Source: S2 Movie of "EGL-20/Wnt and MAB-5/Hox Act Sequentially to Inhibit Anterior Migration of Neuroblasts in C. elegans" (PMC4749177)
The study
The authors examine how the Q neuroblasts of C. elegans L1 larvae and their descendants behave. QL lies on the left side and QR on the right, in the posterior-lateral body. They compare wild type with animals altered in EGL-20/Wnt, BAR-1/β-catenin or MAB-5/Hox.

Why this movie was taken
It is part of the wild-type description, following QL and its daughters, named QL.a (anterior) and QL.p (posterior); a companion movie follows QR. The larva is alive, anaesthetised and immobilised. The casIs330 transgene uses the egl-17 promoter, active in Q cells. Red is mCherry on membranes (myristoylated) and chromatin (HIS-24). Green is GFP fused to the actin-binding domain of moesin, marking F-actin; the Methods also list plain GFP in this transgene. Single panel, spinning disk confocal, one frame every 2 min, about 250 min in total. Anterior is left, dorsal is up. No clock or scale bar is visible. The paper reports events run about twofold slower with this transgene than with the ayIs9 GFP reporter. Green spots outside the cells are not identified.

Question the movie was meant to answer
How do the shape, position, protrusions and F-actin of QL and its daughters change over time in wild type?

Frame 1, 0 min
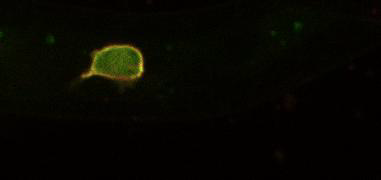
The cell on view is QL, the left Q neuroblast, embedded in the lateral epidermal region of the L1 larva. From other work, QL and QR start as near mirror images but polarise oppositely: QL moves posteriorly over the neighbouring seam cell V5, while QR moves anteriorly. QL then responds to posterior EGL-20/Wnt through BAR-1, which switches on MAB-5/Hox and keeps its descendants in the posterior. Its lineage yields the neurons PQR, PVM and SDQL, plus two cells that die. Movement normally depends on F-actin-driven protrusion and actomyosin contraction, so this wild-type recording tests when and where QL, QL.a and QL.p extend protrusions, and how shape and position follow.

Here QL is still one undivided cell, with a broad, smooth body and no large lamellipodium. The moesin-based reporter and membrane mCherry overlap along its edge, fitting an F-actin-rich cortex beneath the plasma membrane. The interior GFP is probably free reporter or plain GFP; no condensed chromosomes are evident, so mitosis is not apparent. QL extends one narrow process anteriorly and ventrally, carrying both markers. It could be an exploratory protrusion or a trailing process left by posterior movement; one frame cannot distinguish these, nor show whether QL has already migrated.

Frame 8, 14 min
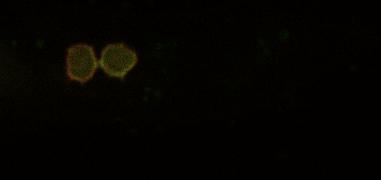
QL divides along the anterior-posterior axis, giving QL.a in front and QL.p behind. QL was probably already close to mitosis at 0 min: by 4 min it has shortened and rounded, and a band of mCherry across its middle at 4-6 min fits HIS-24-labelled chromosomes at a metaphase plate. Its anterior-ventral process does not withdraw at once: it dims at 4 min but is clear at 6 min, still faint at 8 min as the furrow forms, and barely resolved afterwards. By 8 min the cell has elongated and a furrow indents its middle, with faint mCherry patches in both halves suggesting separated chromatin. The furrow closes quickly, leaving two rounded daughters by 10 min and only a narrow bridge by 14 min. Moesin-GFP at the furrow and bridge fits an actomyosin ring, which in other animal cells pinches the cell in two.

The daughters are similar in size. QL.p now has short points on its posterior and ventral edges, perhaps early protrusions, though neither daughter has clearly migrated. The whole field dims, so the weaker signal does not show F-actin loss.

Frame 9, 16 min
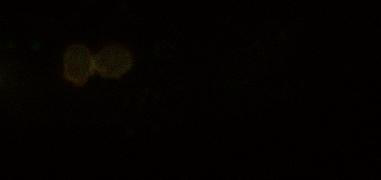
QL.a and QL.p remain joined where the furrow closed, and neither has begun to migrate. The pair and a nearby background spot shift anteriorly together by about the same amount, so this is drift of the larva or stage, and the spacing between the daughters hardly changes. Moesin-GFP and membrane mCherry are still strongest at the junction, which looks a little broader than the thin bridge at 14 min. This could be a midbody with leftover ring F-actin and folded membrane, or the daughters relaxing back against each other as they lose their mitotic rounding. The markers cannot show whether abscission is complete.

QL.a tapers slightly on its ventral side, but no clear protrusion has formed. The short points on QL.p are not resolved. Both markers dim together and the outlines blur, probably from a focus or illumination change, so neither protrusion withdrawal nor cortical F-actin loss can be inferred.

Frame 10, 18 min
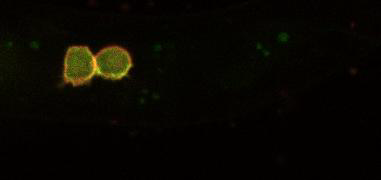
QL.a and QL.p settle against each other after cytokinesis, and QL.a begins to roughen its ventral edge. The thin connection has become a short, flattened contact rich in membrane mCherry and moesin-GFP. This favours the daughters relaxing and adhering as mitotic rounding eases, although a midbody could still be hidden there.

QL.a is now angular, with a ragged ventral margin and a faint, thin process at its anterior-ventral corner. This could be an early protrusion, as the taper at 16 min suggested, or a remnant of QL's own process, which left from the same corner and was still faintly visible during division. QL.p stays rounder, with small points on its posterior and ventral edges and moesin-GFP strongest along its ventral cortex. These may be small F-actin-driven protrusions or retraction fibres left by rounding; their persistence will tell. Diffuse mCherry inside QL.p may be decondensed chromatin in a re-formed nucleus.

Neither cell body has clearly migrated. Both markers recover together, confirming that the dimming at 16 min was an imaging effect, not loss of cortical F-actin.

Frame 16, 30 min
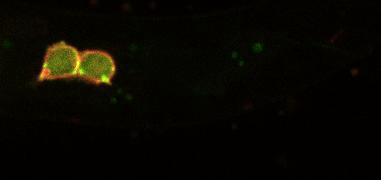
QL.a and QL.p stay attached but polarise toward opposite ends, each building a protrusion at its outer ventral corner. QL.p concentrates moesin-GFP at its posterior-ventral edge from 20 min. This grows into a small, ragged F-actin-rich foot by 28 min and narrows to a point by 30 min. Because the site persists and gains F-actin, active protrusion now seems likelier than retraction fibres. Branched actin assembly, which drives lamellipodia in other migrating cells, is probably at work, but the markers do not test it.

QL.a loses its ragged ventral margin and by 26 min draws out one anterior-ventral point, which gathers membrane mCherry by 30 min. Its dorsal edge also ruffles, so its polarity is not yet tightly restricted.

The broader, brighter contact at 22-24 min is mostly a change of focal plane. The daughters' spacing barely changes, and most of their anterior shift is drift shared with the nearby GFP-channel spots. They lag these spots slightly, but because the spots may themselves move, posterior migration is not established.

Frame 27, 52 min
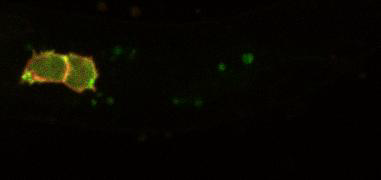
QL.a and QL.p lose their rounded shape and flatten against each other, while their outer ends keep remodelling into F-actin-rich protrusions. QL.a lengthens along the body axis and becomes lower. Its anterior-ventral point persists, gains strong moesin-GFP by 44 min and ends as a short, ragged protrusion. mCherry patches just behind it could be folded or internal membrane, but the marker cannot tell which.

QL.p broadens its activity beyond the posterior-ventral foot: from 40 to 48 min its smooth posterior edge becomes angular and studded with points, then moesin-GFP is again strongest posterior-ventrally at 52 min. Short dorsal spikes on both cells suggest that they still explore while favouring opposite ends.

The contact widens to span nearly the full cell height, probably through adhesion and spreading; its brightest patch, at 38 min, coincides with a focus change. The pair keeps roughly its distance from the nearby ventral spots, so their anterior shift is mostly drift and protrusion has not yet become clear migration.

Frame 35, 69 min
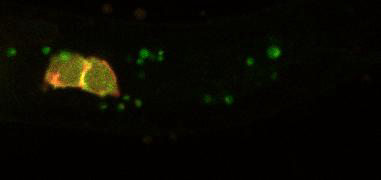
QL.a withdraws its anterior-ventral protrusion, while QL.p keeps a posterior-ventral point, so the pair still explores rather than travels. In QL.a, the moesin-GFP-rich tip seen at 52-54 min loses its strong F-actin by 58 min. The cell then shortens, leaving only a faint anterior-ventral extension. Membrane mCherry gathers into a compact patch behind it by 69 min, possibly folded or internalised membrane from the retracting protrusion.

QL.p loses its bright moesin-GFP spot by 58 min, but a thin, mCherry-rich tip persists as its ragged posterior edge smooths into a taper. A focal shift brings more background spots into view, so some F-actin may lie out of plane. The new spot over QL.a's dorsal edge resembles those spots.

The daughters remain joined by a full-height contact. All drift posteriorly, but the cells again lag the spots. Because they also lagged during anterior drift, the earlier lag probably reflects spots moving in another tissue, not migration.

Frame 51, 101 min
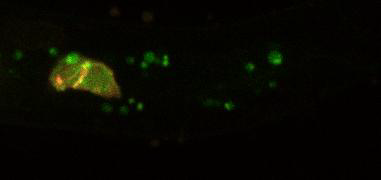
QL.a and QL.p become less alike: QL.a rounds up and shortens, while QL.p stays drawn toward the posterior and takes up more of the pair's length. QL.a first rebuilds a moesin-GFP-rich anterior-ventral point at 75-79 min, so the withdrawal reported at 69 min was only temporary. By 101 min just a small ventral lobe remains. QL.p's posterior edge becomes angular and spiky, then has a ragged, F-actin-rich posterior-ventral tip at 95 min that smooths into a taper by 101 min, consistent with repeated protrusion at a favoured site.

Compact mCherry patches now also appear behind QL.p's active edge, making folded or internalised membrane plausible in both cells. The full-height contact tilts as its ventral end shifts anteriorly, and a faint line crosses QL.a. QL.p may be wedging beneath or overlapping QL.a, although QL.a tilting out of plane could look similar.

QL.p's tip does not clearly advance past the nearby ventral spots, so posterior migration is still not established.

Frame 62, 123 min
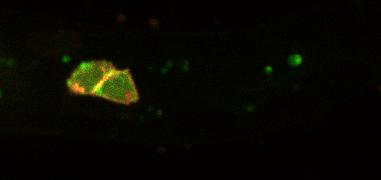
QL.a and QL.p stay stationary as a tightly joined pair, while their outer edges keep remodelling. QL.p loses its long posterior taper: its edge is spiky at 105 min, smooth and rounded at 119 min, and at 123 min angular again with a short dorsal point. No protrusion lasts, which is more like exploration than committed migration. Its tip keeps about the same distance from the nearby ventral spot, so the shared posterior shift is mostly drift. QL.a shows traces of a faint, thin process at its anterior-ventral corner from 113-121 min, too dim to tell a filopodium from a fibre.

A focus change after 109 min sharpens both cells and shows them similar in size, so QL.a's shortening and the line across it at 101 min were probably partly effects of plane or tilt. The contact's slant persists in sharp focus, so it is probably real, with QL.p wedged partly beneath QL.a. Moesin-GFP and membrane mCherry remain concentrated there, fitting adhesion between two F-actin-rich cortices.

Membrane mCherry patches now sit at both outer ventral corners, probably membrane folded or internalised during repeated protrusion and retraction.

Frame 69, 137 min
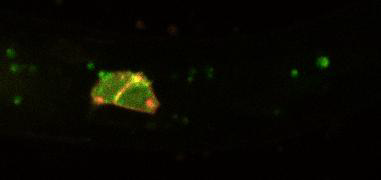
QL.a begins to lean over QL.p. The dorsal notch between the daughters disappears by 129 min, and QL.a's dorsal edge spreads posteriorly as a lip, while the ventral end of their contact stays put. The contact therefore bends into an arc, with moesin-GFP and membrane mCherry concentrated at its dorsal end by 137 min. QL.a may be starting to climb over its sister, using F-actin-driven spreading on QL.p's surface, though tilt could contribute. So the slant may reflect QL.a's activity as much as QL.p wedging beneath.

QL.a also still explores anteriorly. Its moesin-GFP flares near the anterior-ventral corner at 125 min, and the thin process hinted at there since 113 min becomes clear from 127 min, either a filopodium or a retraction fibre. The pair as a whole does not advance past nearby spots; its posterior shift is mostly drift.

The mCherry patches persist and look rounder while nearby edges change, favouring an internal membrane compartment over surface folds.

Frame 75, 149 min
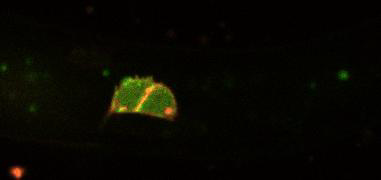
QL.a stops advancing over QL.p, at least in the visible plane, and the sisters settle into one compact dome. QL.a's dorsal lip covers most of QL.p's top at 139-141 min, but from 143 min the contact is a straight slant and QL.p's own dorsal edge is exposed and smoothly rounded. A focus change at 143 min fades many background spots, so the lip may lie out of plane; the climbing suggested at 137 min remains unproven.

QL.a keeps its anterior-ventral process, which is clearest at 143-147 min with moesin-GFP along it and still thin and tapered at 149 min. Seen in nearly every frame since 127 min, it now looks more like a stable F-actin-containing extension than a brief filopodium, though a tethered retraction fibre is possible. QL.a's dorsal edge is finely spiked by 149 min, while QL.p keeps only a small posterior-ventral point.

QL.p's mCherry patch stays round, whereas QL.a's breaks up and flattens along its ventral edge, so folded membrane remains possible there. The pair still mostly drifts with nearby spots.

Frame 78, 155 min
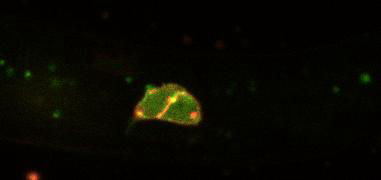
QL.a spreads posteriorly over QL.p again, so the stop reported at 149 min was a pause. Its finely spiked dorsal edge smooths by 153 min, and by 155 min a broad, finely ruffled lip sits over QL.p's anterior-dorsal side. Beneath it, the contact bends posteriorly while its ventral end stays near the same place. Moesin-GFP rises along the dorsal contact from 151 min and gathers into a bright focus at the bend by 155 min. Local F-actin assembly or contraction probably helps reshape this interface, although overlapping or tilted membranes could brighten it too.

QL.a's anterior edge becomes concave by 155 min, so the cell may be shifting its bulk posteriorly, but its thin anterior-ventral process remains. QL.p loses its posterior-ventral point for a rounded lobe. QL.a's fragmented mCherry patch becomes compact again by 153 min, favouring a reshaping internal compartment over simple folds. The pair moves posteriorly almost exactly with the nearby GFP-channel spots, so this is mostly drift.

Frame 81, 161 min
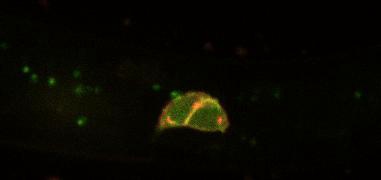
QL.a extends its posterior spread over QL.p, so the dorsal lip seen at 155 min now looks more like sustained overlap than a brief ruffle. The contact arches further back over QL.p's dorsal surface, while its ventral end stays nearly fixed relative to the pair. Moesin-GFP loses its compact focus at the bend after 157 min and lines the lengthening dorsal arc by 161 min, fitting F-actin redistributed along a spreading interface; stacked cortices or tilt could also contribute. Membrane mCherry remains gathered at the bend, perhaps as folded membrane.

QL.a's anterior edge rounds out again, so the concavity at 155 min did not mark a lasting shift of its bulk. Its anterior-ventral process dims by about half but keeps most of its length, so loss of focus is likelier than retraction. Its mCherry patch moves inward from the corner and curves, further favouring an internal compartment. QL.p's rounded posterior-ventral lobe regains a small point, showing renewed exploration. The posterior displacement is almost all drift shared with nearby spots.

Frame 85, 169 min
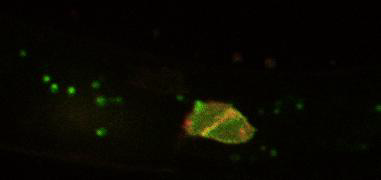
QL.a and QL.p now overlap along most of the pair, with QL.a above and QL.p reaching beneath it. Their contact swings from a steep line with a dorsal arc into one long, shallow slant by 165-169 min. Its ventral end slides anteriorly relative to the pair, but scarcely moves against nearby spots; instead QL.a's front edge draws back slightly and both cells' rear edges advance. QL.a is therefore probably beginning to shift its body posteriorly, rather than being undercut by a QL.p that spreads forward, although a rolling larva could tilt the contact too. Moesin-GFP brightens briefly at the ventral end at 163 min and the dorsal end at 167 min, possibly where F-actin drives spreading or contraction.

QL.a's mCherry patch moves from the ventral corner up its anterior edge by 167 min, making a purely internal compartment less certain. QL.p tapers to a posterior point by 169 min, another exploratory extension. Background spots ahead of and behind the pair all shift posteriorly by less than the pair does. The pair's lead is small, about a twentieth of its length, but its consistency suggests real posterior movement on top of the drift.

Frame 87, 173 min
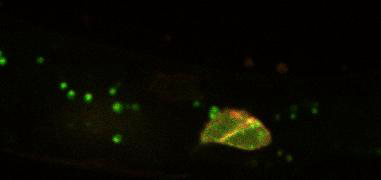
QL.a keeps an anterior-ventral foothold while lying over QL.p. From 171 min its anterior-ventral corner sharpens to a point, with a faint thin process beyond it. The ventral end of the contact stops sliding anteriorly relative to the pair. QL.a may therefore stay anchored in front as its dorsal side spreads back. The contact's dorsal end edges slightly further over QL.p, and moesin-GFP and membrane mCherry brighten there by 173 min, fitting a locally F-actin-rich, overlapping interface, though tilt could contribute.

QL.p withdraws its posterior point by 171 min and becomes bluntly rounded, so that extension was again brief.

QL.a's anterior mCherry patch fades as another appears along its dorsal edge at 173 min; membrane may be moving or folding anew, or a different plane is in view. The pair's posterior displacement closely matches nearby GFP-channel spots, so it is mostly drift rather than migration.

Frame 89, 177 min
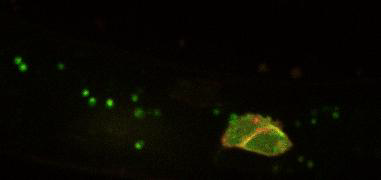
QL.a renews its spread over QL.p. Their contact, a nearly straight slant at 173 min, bows into an arc over QL.p's dorsal side by 177 min, while its ventral end keeps its place in the pair. QL.a's dorsal edge becomes ragged, with faint, membrane-rich ruffles reaching past the bend. Moesin-GFP loses its compact focus at the contact's dorsal end and lines the arc down QL.p's posterior-dorsal side, much as it did from 155 to 161 min. This repeat suggests that QL.a spreads in bouts, with F-actin probably gathering locally and then extending along the interface, though stacked cortices or tilt could add brightness.

QL.a's anterior-ventral corner blunts but does not retreat, so its front probably stays anchored. QL.p's blunt posterior end sharpens again into a short point.

QL.a's dorsal mCherry patch rounds up and lies just inside the edge, favouring an internal compartment. The pair moves with spots on both sides, so this is drift, not migration.

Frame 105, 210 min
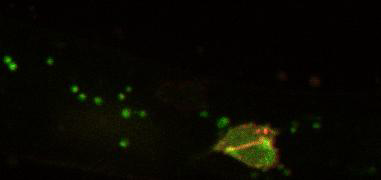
QL.a now migrates posteriorly over QL.p and comes to lie almost entirely above it, so the sisters are stacked dorsal over ventral rather than front to back. Against spots both ahead of and behind the pair, QL.a's centre advances by about a quarter of the pair's length, whereas QL.p's shifts about a third as far and sinks ventrally. A dim mCherry-labelled profile dorsal and anterior to the pair gives the same result, and the dorsal and ventral rows of spots keep their spacing, so drift or a rolling larva is an unlikely explanation. This fits other work, in which QL.a migrates over a QL.p that does not migrate (PMC12533845).

The arc over QL.p persists to 188 min, straightens into a slant by 200 min, and becomes shallow by 210 min as QL.a's rear nearly reaches QL.p's posterior edge. QL.a's posterior-dorsal edge becomes spiky from 200 min. Moesin-GFP is strong at this end of the contact, fitting F-actin-driven posterior spreading.

QL.a's front moves posteriorly too, by about half as much as its rear, yet stays tapered with a thin process ahead of it. A moesin-GFP-rich tip forms there at 198-202 min, so the front still remodels. QL.p points posterior-ventrally at 200-204 min, then blunts. QL.a's mCherry patch enlarges, meets the contact by 194-200 min and breaks into spots near the advancing edge; folded or trafficking membrane are both plausible.

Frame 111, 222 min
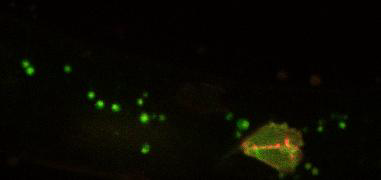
QL.a and QL.p become almost fully stacked: their contact flattens from a shallow slant to nearly parallel with the body axis, so QL.a lies above QL.p along most of the pair. QL.a's rear edge draws level with QL.p's, but its front holds its place against nearby spots. The contact's anterior end comes close to the pair's front by 220-222 min, where the tip blunts and membrane mCherry gathers. The last step therefore comes mainly from QL.p extending forward beneath QL.a, with only a small further advance by QL.a. The thin anterior-ventral process persists at full length and could be a tether; because both cells now meet at the front, it can no longer be assigned to QL.a with certainty.

At the rear, a finely spiked QL.a edge rounds out, fitting continued exploration. mCherry curves up from the contact at 212 min, compacts by 214-218 min, then forks by 222 min. That favours mobile or folded membrane at the interface, with overlapping flaps possible. Moesin-GFP stays high nearby.

The pair as a whole moves posteriorly together with the spots on every side, so this displacement is drift and QL.a's migration has slowed.

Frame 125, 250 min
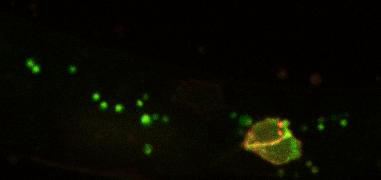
QL.a partly reverses its spread: by 250 min it is shorter and rounder, and QL.p again forms the pair's rear. The stacking is most complete at 224-232 min, when the contact lies flat; its posterior end then tilts dorsally from 236 min as QL.a's rear draws back. A bright moesin-GFP focus marks that end at 236-240 min. By 250 min the signal extends along both cells' posterior edges, perhaps reflecting contraction at QL.a's rear and renewed protrusion by QL.p, though overlap or tilt could contribute. From other work, QL.a divides soon after passing over QL.p (PMC12533845), so rounding before mitosis is another possibility.

In front, an mCherry-rich tip draws out by 236 min, then retracts by 246 min, but the thin process ahead of it remains faintly visible to 250 min. The front therefore keeps exploring while the process persists as a possible tether.

mCherry leaves the interface for QL.a's posterior-dorsal side and resolves into two round spots, favouring internal membrane compartments. Neither daughter visibly divides. Against nearby spots QL.a slips back by about a third of the distance it gained between 161 and 222 min, so it ends posterior to where it lay at 161 min, above a QL.p that has moved much less.

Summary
QL divides almost at once. It rounds up by 4 min, keeps a thinning anterior process to about 8 min, furrows by 8 min and gives similar-sized QL.a and QL.p by 10-14 min. The daughters relax into a broad contact that lasts throughout. From 18 to about 123 min they stay side by side, while F-actin-rich protrusions repeatedly form and retract, favouring QL.a's anterior-ventral and QL.p's posterior-ventral corners.

From about 137 min QL.a's dorsal side leans over QL.p, pausing at 143-149 min. Between 161 and 222 min QL.a's body then moves posteriorly over QL.p by about two fifths of the pair's length, while QL.p's centre hardly moves along the body axis. Moesin-GFP is often concentrated along their contact, suggesting local F-actin assembly or contraction. Stacking is most complete at 224-232 min. By 250 min QL.a has shortened and slipped back by about a third of its gain, and QL.p again forms the rear. Neither daughter divides.

From other work, MAB-5 acts downstream of Wnt to drive QL.a posteriorly over a QL.p that does not migrate; QL.a then divides, and QL.ap moves into the tail as PQR (PMC12533845). The movie fits the first of these steps but does not test the genes. In the companion movie QR.a instead crawls anteriorly and separates from QR.p by about 120 min, before dividing; QL.a and QL.p never separate here.

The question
The movie answers most of it. Shape, division and protrusions are clear: one cell at 0 min, opposed protrusions at 52 min, QL.a leaning over QL.p at 137 min, broad overlap at 173 min, stacking at 222 min and partial reversal at 250 min. F-actin is cortical throughout, with transient enrichment at protrusions and the sister contact, although overlap, tilt and focus limit comparisons of brightness.

Position needs care because the larva drifts. The mCherry-channel spots that barely follow the pair lie outside the larva's outline, so they are poor landmarks. Landmarks inside the larva show no posterior advance of the pair from 52 to 137 min, then a clear advance of QL.a after 161 min. QL's migration before division is not captured, nor is QL.a clearing QL.p or dividing.

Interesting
1. QL.a migrates over a nearly stationary QL.p in bouts and then slips back (161-250 min). QL.p may serve as its substrate. I am confident of the movement, because spots ahead and behind and a dim mCherry-labelled profile agree and the spot rows show little sign of rolling; I am less sure what drives it. Label each sister separately, record full z-stacks with a seam-cell marker, and ablate QL.p.

2. A thin anterior-ventral process, faint from 113 min and clear from 127 min, remains visible to 250 min while QL.a moves backward. It could be a tether or residual anterior polarity; late on it could belong to either sister. Confidence is fairly high for its persistence and low for its role. Sever it with a laser, and compare its lifetime in *egl-20* and *mab-5* mutants.

3. Membrane mCherry gathers into patches near protruding corners, from about 30 min in QL.a and 73-77 min in QL.p; in QL.a patches later appear dorsally and at the contact, with two round spots at 250 min. These could be endocytic compartments recycling membrane. Confidence is moderate, since folds are possible and no single patch was tracked continuously. Image RAB-5, RAB-7 and RAB-11 markers, and block endocytosis in Q cells.

